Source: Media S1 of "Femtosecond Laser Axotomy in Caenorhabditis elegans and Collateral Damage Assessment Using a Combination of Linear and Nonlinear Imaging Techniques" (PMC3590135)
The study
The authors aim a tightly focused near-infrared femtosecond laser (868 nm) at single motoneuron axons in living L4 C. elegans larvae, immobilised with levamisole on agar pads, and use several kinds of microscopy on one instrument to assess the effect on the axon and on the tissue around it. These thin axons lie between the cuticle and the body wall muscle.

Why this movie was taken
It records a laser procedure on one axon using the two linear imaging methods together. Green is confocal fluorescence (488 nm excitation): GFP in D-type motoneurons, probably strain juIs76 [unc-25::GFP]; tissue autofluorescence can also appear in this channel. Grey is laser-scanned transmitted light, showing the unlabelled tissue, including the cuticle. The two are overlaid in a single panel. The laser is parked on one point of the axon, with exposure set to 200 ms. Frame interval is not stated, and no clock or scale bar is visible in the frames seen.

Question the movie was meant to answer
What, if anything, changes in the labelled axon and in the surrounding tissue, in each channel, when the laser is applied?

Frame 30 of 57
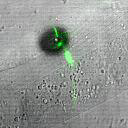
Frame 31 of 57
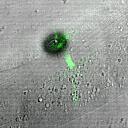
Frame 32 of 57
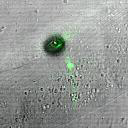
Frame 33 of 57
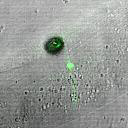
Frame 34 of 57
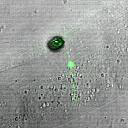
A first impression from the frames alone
Axon label outside the bubble disappears late and progressively, from the cut side inward. At frame 30 a substantial bright stretch survives outside the bubble outline. It is still elongated at frame 31, when the bubble is already smaller. At frame 32 it is a core with a dim taper toward the laser site, at frame 33 the taper is faint, and by frame 34 only a compact core remains. The bubble never covered this stretch, so refraction or direct obliteration does not explain the loss. The core itself stays put, but the visible labelled end clearly moves back, which qualifies the notes' statement that there is no retraction. Possible causes are rapid recoil of the open stump into a bulb, drainage of cytoplasmic GFP from an unsealed end, or tilting of this stretch out of the optical section while tissue moves in depth. The simultaneous change in granule contrast keeps tilt a serious alternative.

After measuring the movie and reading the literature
Cut axon end pulls back after the shot
In one filmed worm axon, a bright stretch outside the laser bubble survives the cut for one or two frames and then shortens from the cut side to a compact round end, which the authors already describe for this movie as retraction.

In the one axon of this movie, the part lying outside the laser bubble does not vanish with the shot. At frame 30 a bright stretch runs from the bubble edge to where the axon normally fades. Over the next four frames it shortens to a compact round end. Green signal in the lost stretch falls from 7,936 at frame 30 to 3,756, 2,150, 1,656 and 1,565. The tip lies about 18, 8, 4 and then 2-3 pixels from the final end. The retreat begins at the cut side and slows, covering about 7 µm beyond tissue movement, by my reading of the Figure 2 scale bar. The signal was flat for 29 frames before. The observation is confirmed.

One detail needs correcting. The core does not stay put: it moves down about five pixels, as do nearby granules (+4), while the lower cuticle does not.

The cause is not settled. No z-stack or membrane label exists for this axon. The one balance test possible went against simple recoil: matched for tissue shift, the base gains 31% at frame 31, returns to its earlier value, then falls 12-18% below it, so the lost signal is not recovered there. Clipped green weakens that test. The final end is also only slightly wider than the axon was. I still favour retraction with some loss of cytoplasm, at about 60%, because the loss is ordered, ends in a sharp round tip in the unmixed confocal panel, and never reverses. Pure drainage fits less well, since the dim shaft keeps its signal. Tilt remains a real rival, since the granule pattern changes and never fully returns. Media S2 shows the danger: a stump dims to 58% in confocal yet is bright in the later two-photon image.

The behaviour repeats in 0 of 1 other movies. The Media S2 gap opens at once and does not widen after the tissue settles. The axons in Figures 4 and 5 show small gaps without a distant round end.

The source paper already reports the main point. The legend of this movie says it shows retraction of the cut ends, the Results call it clear, and the Methods use retraction, bumps and spilled axoplasm as signs of a true cut. Another group reports 2-4 µm gaps after initial retraction in the same neurons. Only the frame-by-frame course, and its overlap with bubble shrinkage, is unprinted. It was seen once, without a clock, so the score is low.

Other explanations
1. Drainage of cytosolic GFP from an unsealed end as the main cause: about 20%. For: signal is not conserved (rows 50-80: 9,933 before, 13,001 at frame 31, about 7,000-8,000 later; matched base); the authors list axoplasm spilling as a sign of cutting. Against: the shaft at rows 80-112 stays 4,270-5,130 versus 4,668 at frame 29, and the end stays bright. Clipping prevents a verdict.
2. Tilt or defocus of the stretch as the main cause: about 16%. For: the granule match falls from 0.97 to 0.49-0.65 after best shift and stays 0.51-0.63, so the plane or tissue arrangement changed and never fully returned; Media S2 dimming was not seen in TPEF. Against: loss is ordered from the cut side to a sharp round end, and the stretch never reappears. The authors imaged several planes after surgery but show no stack for this axon.
3. Refraction or shadow by the bubble: about 2%; the stretch is bright when the sampled bubble is largest.
4. Bleaching or codec artefact: about 2%; flat baseline, and the loss is in Figure 2D.
A larger, unsampled bubble between frames 29 and 30 could have injured the stretch, so 'the bubble never covered it' is unproven.

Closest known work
Nearest: PMC3590135 (source; text and Figures 2-6 opened), same movie, retraction stated outright. Left as new: only the frame-by-frame course, its overlap with bubble shrinkage, and the size of the tissue shift, in 1 axon.
PMC7066168 (opened by keyword): same D-type commissures, images 1 s after cutting, gaps after initial retraction of 2.03 µm (Ti:Sapphire), 2.4 µm (Yb fibre), 3.8 µm (nanosecond). Same phenomenon; the retreat here is larger, with a large bubble.
PMC3264548 (opened by keyword): Drosophila, responses within seconds of laser injury; mCD8-GFP intensity unchanged; no stump retraction passage found.
PMC3358320 (opened by keyword): C. elegans axotomy; no recoil course found.
PMC6820550 (opened by keyword): recoiling liquid filament gathers an end blob; analogy only.
PMC4254741 and PMC4696538, opened by keyword: nothing on stump retraction. The paper's references 4 and 12, cited for retraction and spilling, were not found in the open searches and were not read.

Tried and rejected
Mass balance of GFP between stretch and end: it went against simple recoil, but clipping and block compression leave it inconclusive. My first claim that the end is clearly wider than the axon it replaces was narrowed after a perpendicular width check. Part of the raw frame-31 rise at the base was tissue shift; the matched rise is 31%, not the raw doubling. Granule return as proof of restored focus: rejected, as the match never recovers. Media S2 as a repeat: rejected, no ordered shortening, and Figure 3J shows the stump. Searches for recoil in the first seconds gave no frame-level stump course. The first script failed on an import and was rerun.

